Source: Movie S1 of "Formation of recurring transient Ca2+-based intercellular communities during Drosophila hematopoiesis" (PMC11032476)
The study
The authors dissect intact lymph glands, the larval blood-forming organ of Drosophila, keep them alive in culture, film calcium in individual blood progenitors, and use computational analysis to ask how signalling in single cells relates to signalling across the tissue.

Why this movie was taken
It is the basic recording of calcium activity in an untreated wild-type gland. Blood progenitors express the calcium sensor GCaMP6f (green, brighter when calcium rises), driven by the progenitor-specific Tep4-Gal4. Single panel, confocal, 40x oil objective, 25 °C, no image stabilisation. The larval stage is not stated for this movie; it is probably mid-third instar. Scale bar 14 µm, about two cell diameters. The printed clock runs from 00:14:30 to 00:30:17, which appears to be hours:minutes:seconds, so about 16 min of recording; the paper gives 2.3 to 6.7 s per frame across its recordings.

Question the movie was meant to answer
How does calcium change over time in individual blood progenitors, and is there any relation between the signals of neighbouring cells?

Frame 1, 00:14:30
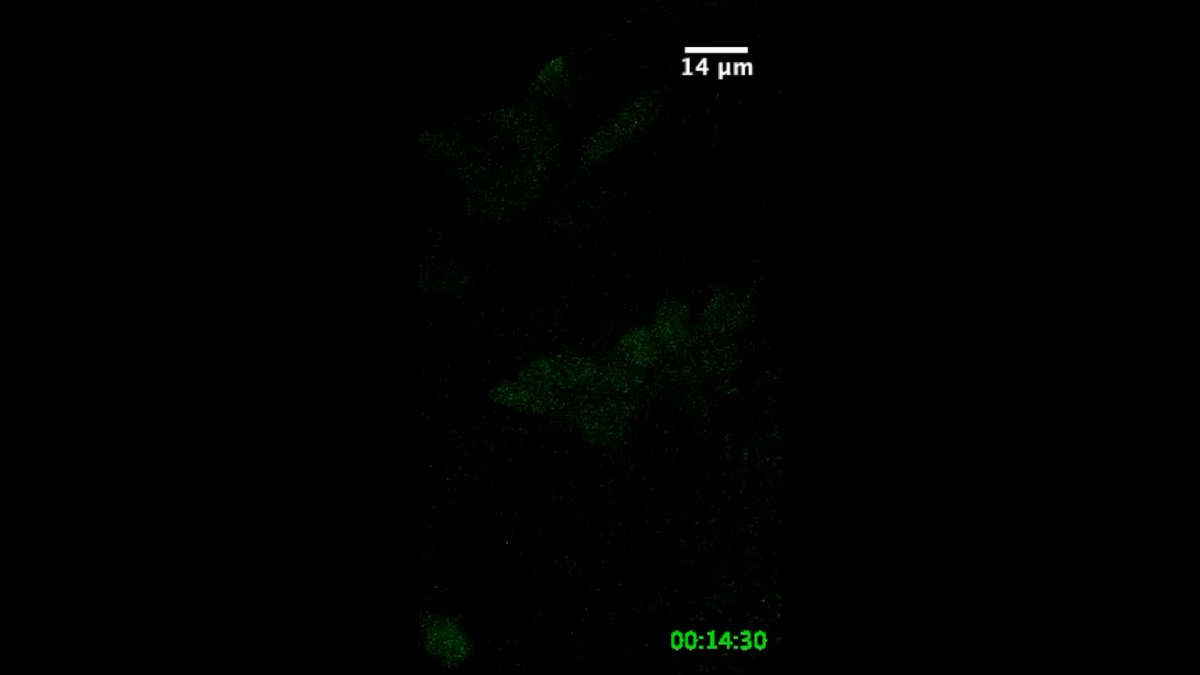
The blood progenitors of the larval lymph gland sit packed together in the medullary zone of each primary lobe, where they stay undifferentiated while signals from the niche (the posterior signalling centre), from the heart tube and from maturing hemocytes balance their maintenance against differentiation. Calcium is one of the messengers they use. In other work, high cytosolic calcium in progenitors, raised for example through the IP3 receptor, holds back differentiation (PMC7781598), and gap junctions link cells in the gland. In most animal cells, a brief rise comes from IP3-receptor release from the ER, often with entry across the plasma membrane, and ends as SERCA and plasma membrane pumps clear the calcium. Here Tep4-Gal4 limits GCaMP6f to progenitors, so the sensor can show whether each cell fires alone or in relation to its neighbours; unlabelled cells may lie in the dark regions.

Right now the progenitors are mostly near resting calcium. A connected band of cells glows weakly and fairly evenly, with an elongated cell or group beyond it, and none is in a strong transient. One rounded cell in the band and an isolated cell near the edge are slightly brighter, which could mean modestly higher calcium, more sensor or better focus. A very faint ring about 25 µm across around a dark, probably nuclear, centre is too large for a progenitor; it may be a pericardial cell, which beside the lymph gland has abundant cytoplasm and a large nucleus (PMC8883574).

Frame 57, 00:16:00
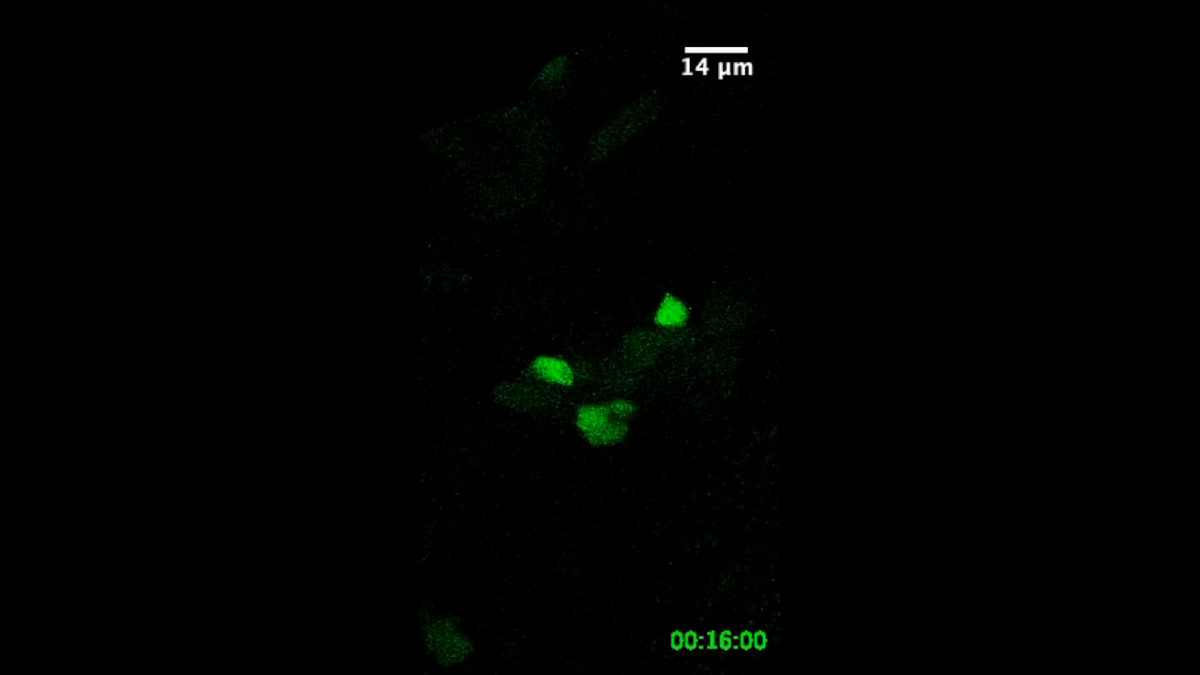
The progenitors have begun firing discrete calcium transients, most of them filling a whole cell, while most neighbours stay near rest. The elongated group is at least two cells: a spindle-shaped progenitor fires alone by 14:36, and the cell nearer the band, still at rest across a sharp border, joins at full strength by 14:43, with a weaker rise in a small cell nearby. All are back to baseline by 15:02, after roughly 25 s, fitting store release followed by pumping.

The band then stays quiet apart from a modest rise in part of its far end. A cell on the band's lower edge fires by 15:28. A thin sliver of another cell starts rising by 15:34 and the cell touching the first fires by 15:40. By 16:00 the sliver is at rest, the touching cell has faded, a third lower-group cell against them has risen, and two separate band cells are strongly active.

The lower sequence could be calcium or IP3 passing through gap junctions, or a shared extracellular cue; the sliver lies across a dim gap, so it fits contact relay less well. The two separate cells have resting cells between them in this plane, so they could be independent or linked out of focus. The slightly brighter rounded cell stayed at rest, so its glow did not herald a transient.

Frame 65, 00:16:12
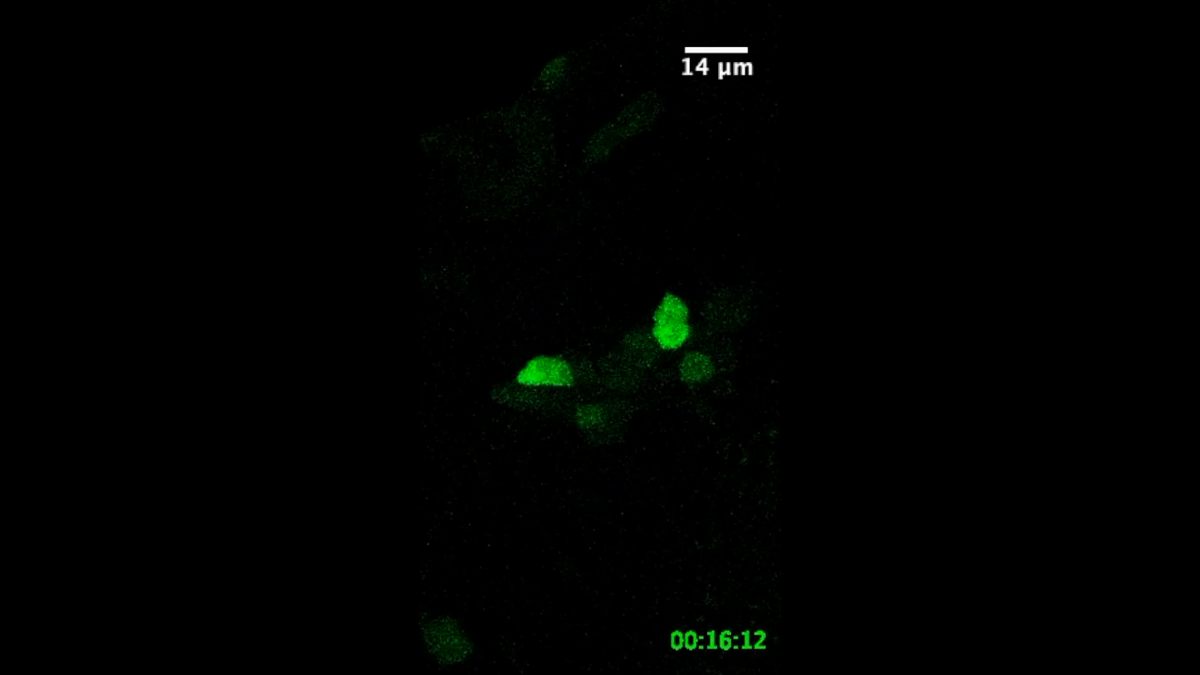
Calcium activity is now passing to immediate neighbours at both of the active band sites. By 16:06 a progenitor pressed against the upper active cell fires more strongly than the first, which stays raised but dimmer. By 16:12 a cell beside the other active progenitor has also lit up, and a rounded cell just beyond the upper pair is rising modestly. Meanwhile the lower group recovers: its first two cells are at rest by 16:06, leaving only the third, last-activated one, which is fading by 16:12.

The first cell at each band site was active before its partner and still raised when the partner fired, as expected if IP3 or calcium crosses gap junctions and triggers fresh store release. The stronger second response suggests regeneration rather than passive leakage, though sensor level could differ. A local secreted cue remains possible. Band cells between the sites stay quiet, which argues against a uniform tissue-wide trigger and suggests that coupling or readiness to fire varies between progenitors.

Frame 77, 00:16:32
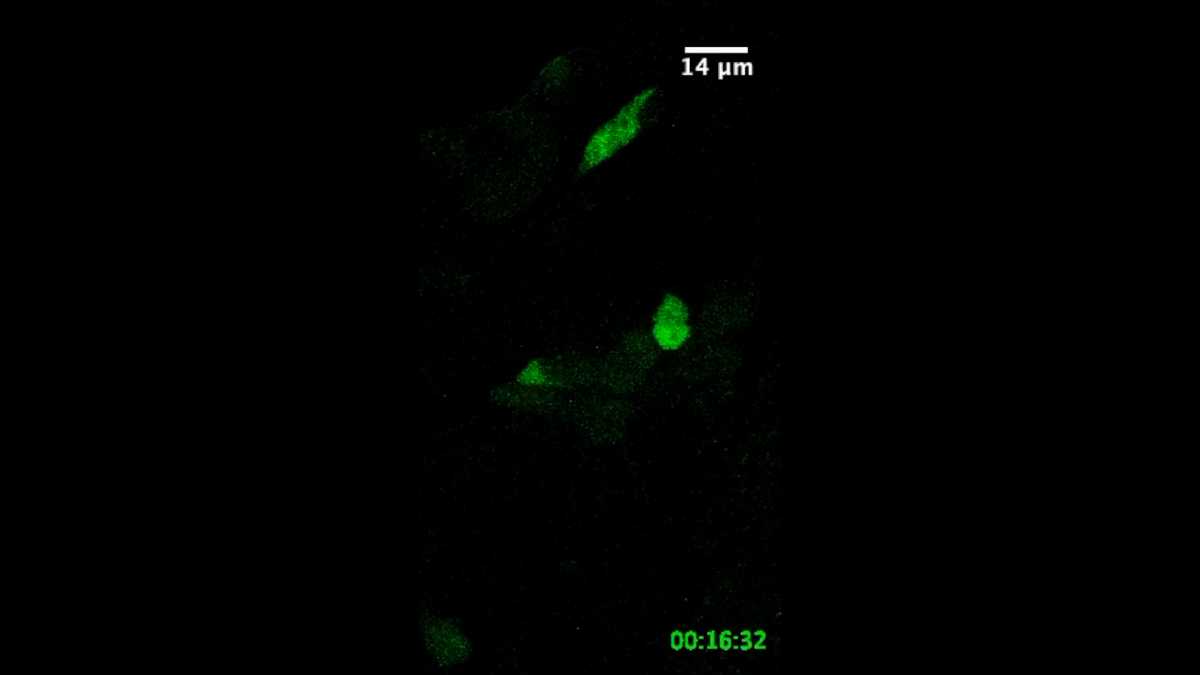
The elongated group has fired again, about 100 s after its last flare, so its stores can refill and release repeatedly. This time the order is reversed: the band-facing progenitor rises by 16:25 while the spindle-shaped one stays at rest across a sharp border, and by 16:32 the spindle has joined out to its narrow tip. Each shows a darker, probably nuclear, centre, which supports two cells. Dim material beside the spindle's tip does not take part and may be another cell. The delay of one frame fits local gap-junction relay, and the reversal suggests that either cell can lead.

Recovery is uneven in the band. The rounded cell returns to rest by 16:25, and in the other active pair one progenitor is nearly at rest while its partner stays raised. The upper pair remains strongly active, its first cell now raised for over 30 s. Perhaps prolonged IP3 signalling or calcium entry sustains it; communication evidently does not force neighbours to recover together.

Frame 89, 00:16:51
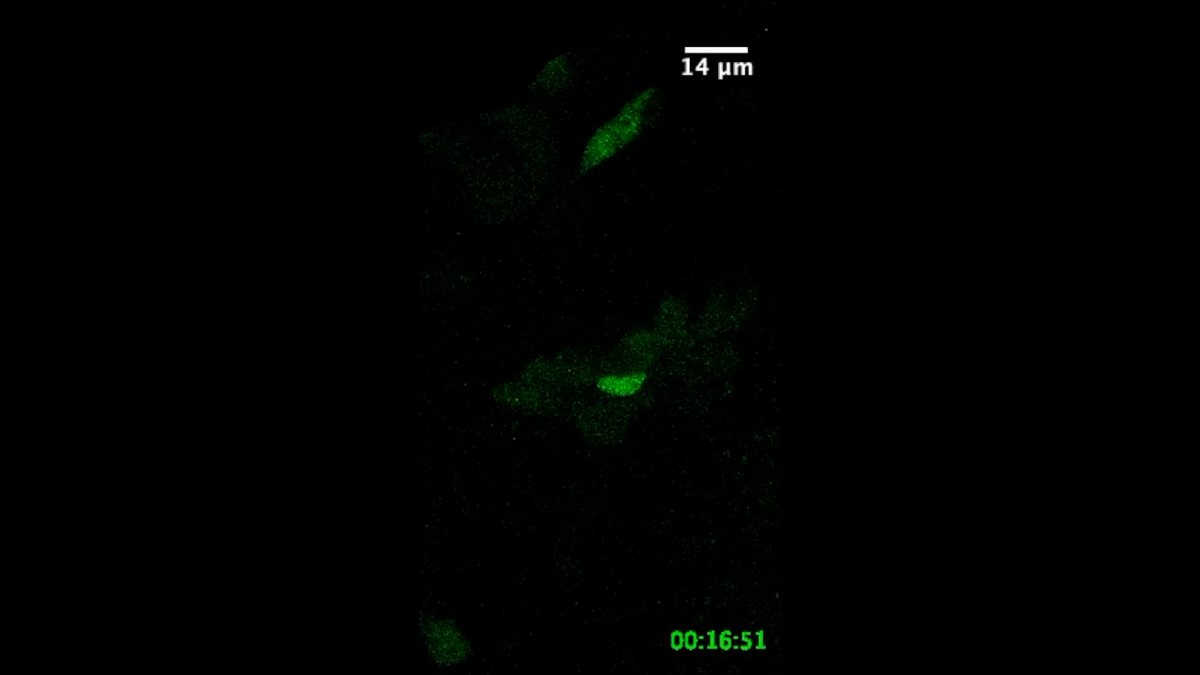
The progenitors are mostly clearing calcium while one new cell fires. The last active cell at the band's tapered end is at rest by 16:38. The upper pair fades to near rest between 16:38 and 16:51, and the member that was brighter at 16:32 is the dimmer by 16:44, so each cell probably sets its own balance of release and pumping.

By 16:51 a crescent-shaped mid-band progenitor has risen from rest to a strong transient in under about 7 s, fitting regenerative store release. It includes the place where the thin sliver was raised at 15:40. None of its visible neighbours was active just before, and a near-resting cell lies between it and the fading pair. This looks less like contact relay: it may have fired spontaneously, been triggered from outside this plane, or received IP3 through a cell that did not itself fire.

The elongated pair declines slowly and is still raised 26 s after the band-facing cell fired, a little longer than its first flare. The spindle peaked one frame after its neighbour and both then fall together, so recovery here is more closely matched than activation was.

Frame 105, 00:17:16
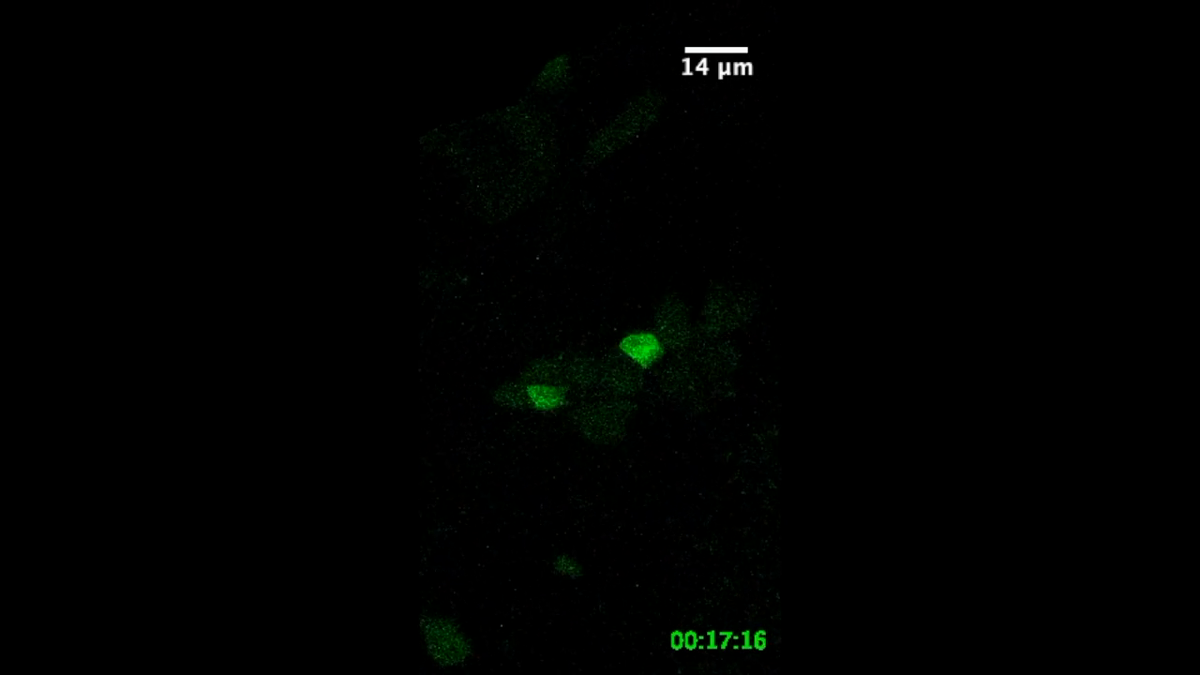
The progenitors are firing in staggered order, each site clearing its own calcium. The crescent-shaped mid-band cell declines from 16:57 and is at rest by 17:10, and the elongated pair is near rest by 16:57. By then a cell near the band's tapered end has started a transient, brightest in only part of its cytoplasm; by 17:04 the signal fills it, suggesting a regenerative store-release wave. That wave seems to start on the side away from the crescent cell, and about one cell diameter of resting tissue separates the two, so direct relay between them looks unlikely. Its calcium is still raised at 17:16.

Between 17:10 and 17:16 the rounded progenitor, slightly brighter than its neighbours at rest, fires sharply for the first time in this recording. It lies close to the now-silent crescent cell, so delayed IP3 relay is possible, but that neighbour had already recovered and independent firing is equally plausible. A small, isolated profile well below the band rises weakly by 17:10 and dims by 17:16, with no visible active neighbour. Proximity alone therefore does not predict who fires next.

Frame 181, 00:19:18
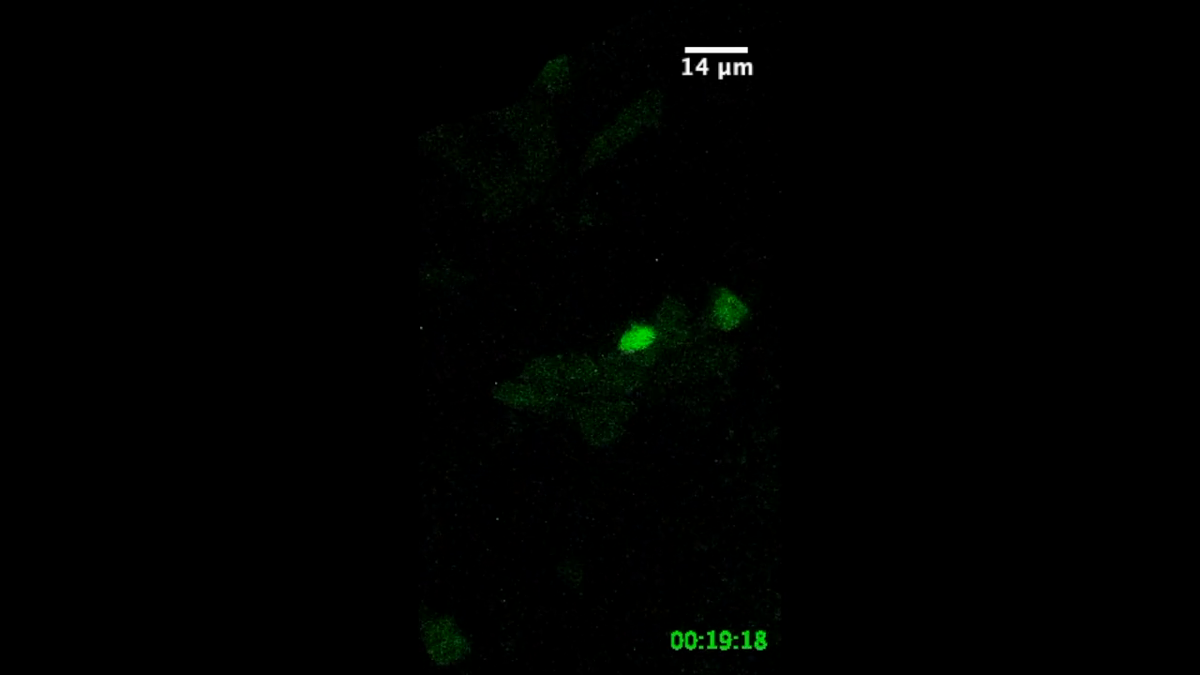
The progenitors relay once within the band and otherwise fire in scattered bouts separated by near-silence. By 17:29 the rounded cell, still raised, has been joined by the mid-band cell touching it, and by 17:42 the second cell is the brighter while the first is near rest; this fits gap-junction passage of IP3 or calcium. Meanwhile, isolated progenitors at opposite ends of the field, over 130 µm apart, become strongly active at 17:29 and 17:36 with resting cells between them, suggesting coincidence or a shared cue.

The isolated edge site fires in only one part, behind a sharp border, so it probably holds at least two cells. That part stays raised to 18:20, dipping once at 17:48, about 45 s in all, and recovers by 18:33. A wedge-shaped band cell, raised from 18:08 to 18:33, also fluctuates before recovering.

The far-end cell fires strongly by 19:05. By 19:11 a very strong transient appears at the rounded cell's site, in a smaller outline shifted to one side, while the far-end cell fades; resting cells separate the two. The different outline suggests a second progenitor overlapping the rounded one. Silence therefore looks like recovery, not exhaustion.

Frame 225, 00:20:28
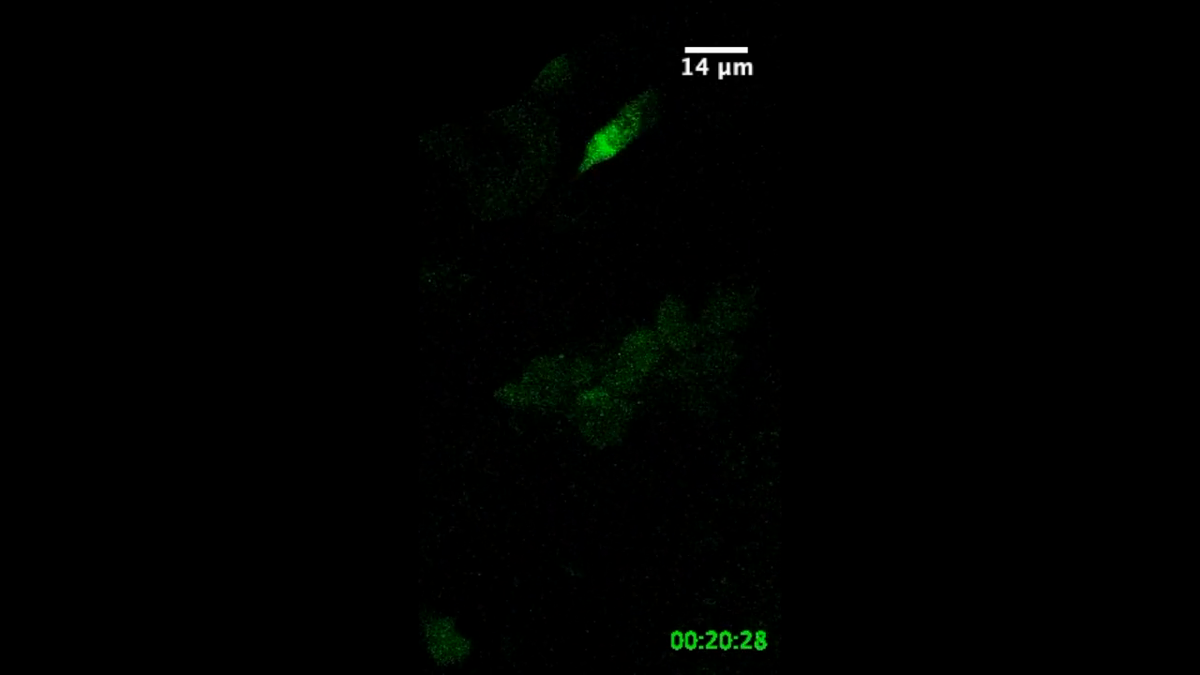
The elongated group now shows a third member, and it fires on its own. The outermost cell, beside the spindle's tip, is active by 19:30 and still raised at 19:56 behind a sharp border, while the other two stay near baseline. It recovers by 20:03 and the group is silent at 20:16. By 20:28 the band-facing cell fires strongly and the spindle is beginning to rise, while the outermost cell stays at rest. The second flare comes 25 to 30 s after the outer cell recovered and starts at the opposite end, so relay between them is unlikely; if gap junctions link these cells, coupling does not guarantee a joint response.

In the band, the far-end cell settles by 19:37 and its stronger companion by 19:43, so clearance again differs between cells. A narrow progenitor against the lower group then fires by 20:03 without recruiting visible neighbours, and decays slowly past 20:28. At 20:09 two small, isolated profiles, one near the elongated group and one well below the band, rise weakly in the same frame and fade; at over 75 µm apart this is probably coincidence or a shared cue.

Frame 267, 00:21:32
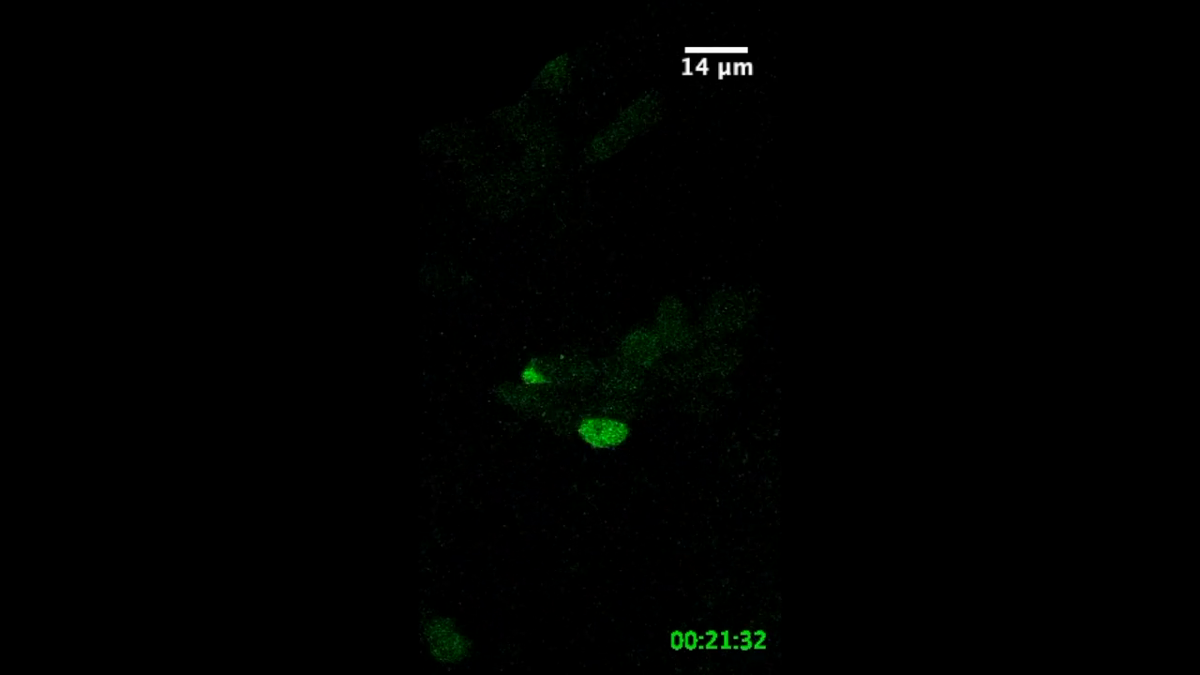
The two inner members of the elongated group now fire together while the third stays out. The spindle, weakly raised at 20:28, is as bright as the band-facing cell by 20:35, and both decline together to near rest by 20:54. The spindle therefore followed within about 7 s, fitting gap-junction relay of IP3 or calcium. The outermost cell, which fired alone about a minute earlier, does not rise, so it may be weakly coupled to the spindle or not yet ready to fire again.

In the band, a thin sliver rises by 20:41, a small progenitor at its end follows by 20:48 and is strongest at 20:54, and both have largely recovered by 21:00; the order fits local relay. A small patch at the far end is raised at 20:48 and 20:54, and the far-end cell fires across its cytoplasm by 21:00, suggesting an internal store-release wave or relay from a neighbour. A confined rise at the field's upper edge runs from 20:54 to 21:06, too distant for obvious contact relay.

After silence at 21:20, a lower-group cell and a small wedge-shaped profile at the band's tapered end fire by 21:32 with resting cells between them, so independent firing or an unseen link remains possible.

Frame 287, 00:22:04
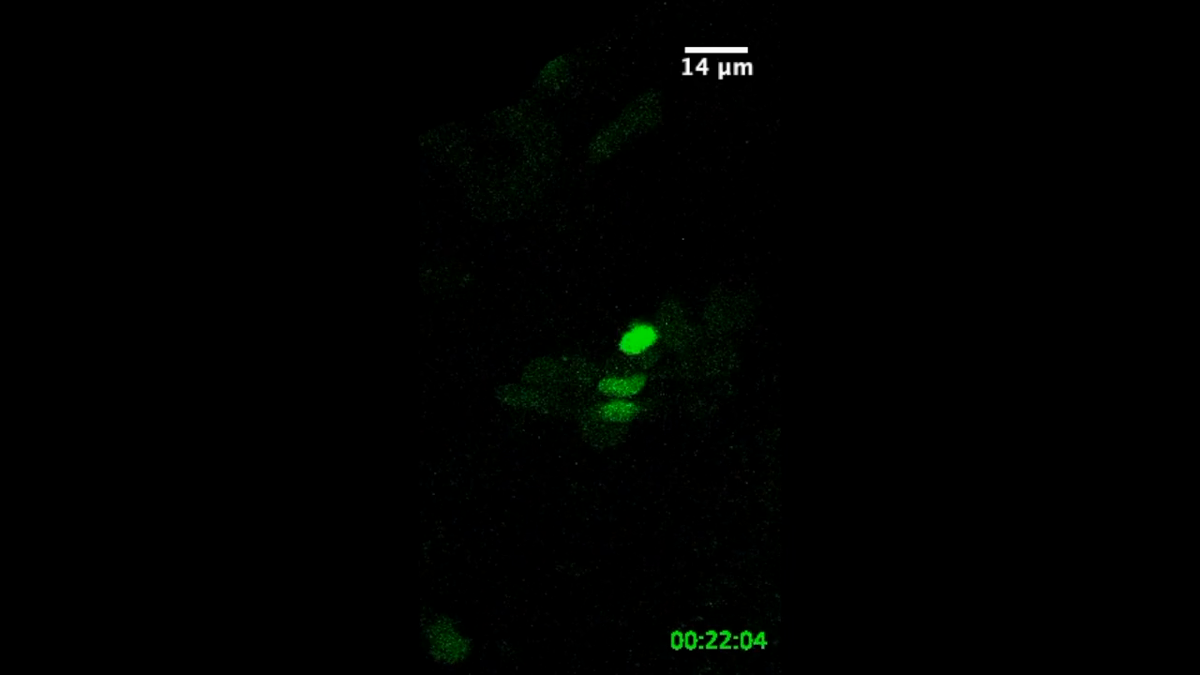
The progenitors now fire in what looks like a stepwise relay through the lower group, the clearest chain so far. The lower cell, active since 21:32, is joined by the cell touching it by 21:45. The crescent-shaped cell just beyond follows by 21:58, while the first two are still raised, and by 22:04 the first is near rest. Steps of about 13 s fit IP3 or calcium crossing gap junctions and building up until each cell releases its own stores; chance firing in this order remains possible.

At the band's tapered end, the small wedge that fired at 21:32 is joined by the oval cell against it by 21:39. These are probably the same two neighbours that fired as oval then wedge at 16:00 to 16:12, so the order is now reversed; both clear by 21:58. The rounded cell rises moderately by 21:39 and also clears by 21:58.

At 22:04 a very strong transient appears in a smaller outline overlapping the rounded cell's edge. It matches the outline that fired at 19:11 rather than the rounded cell itself, so it is probably the second, overlapping progenitor firing again. It could be the chain's next cell, across a narrow resting gap, or independent.

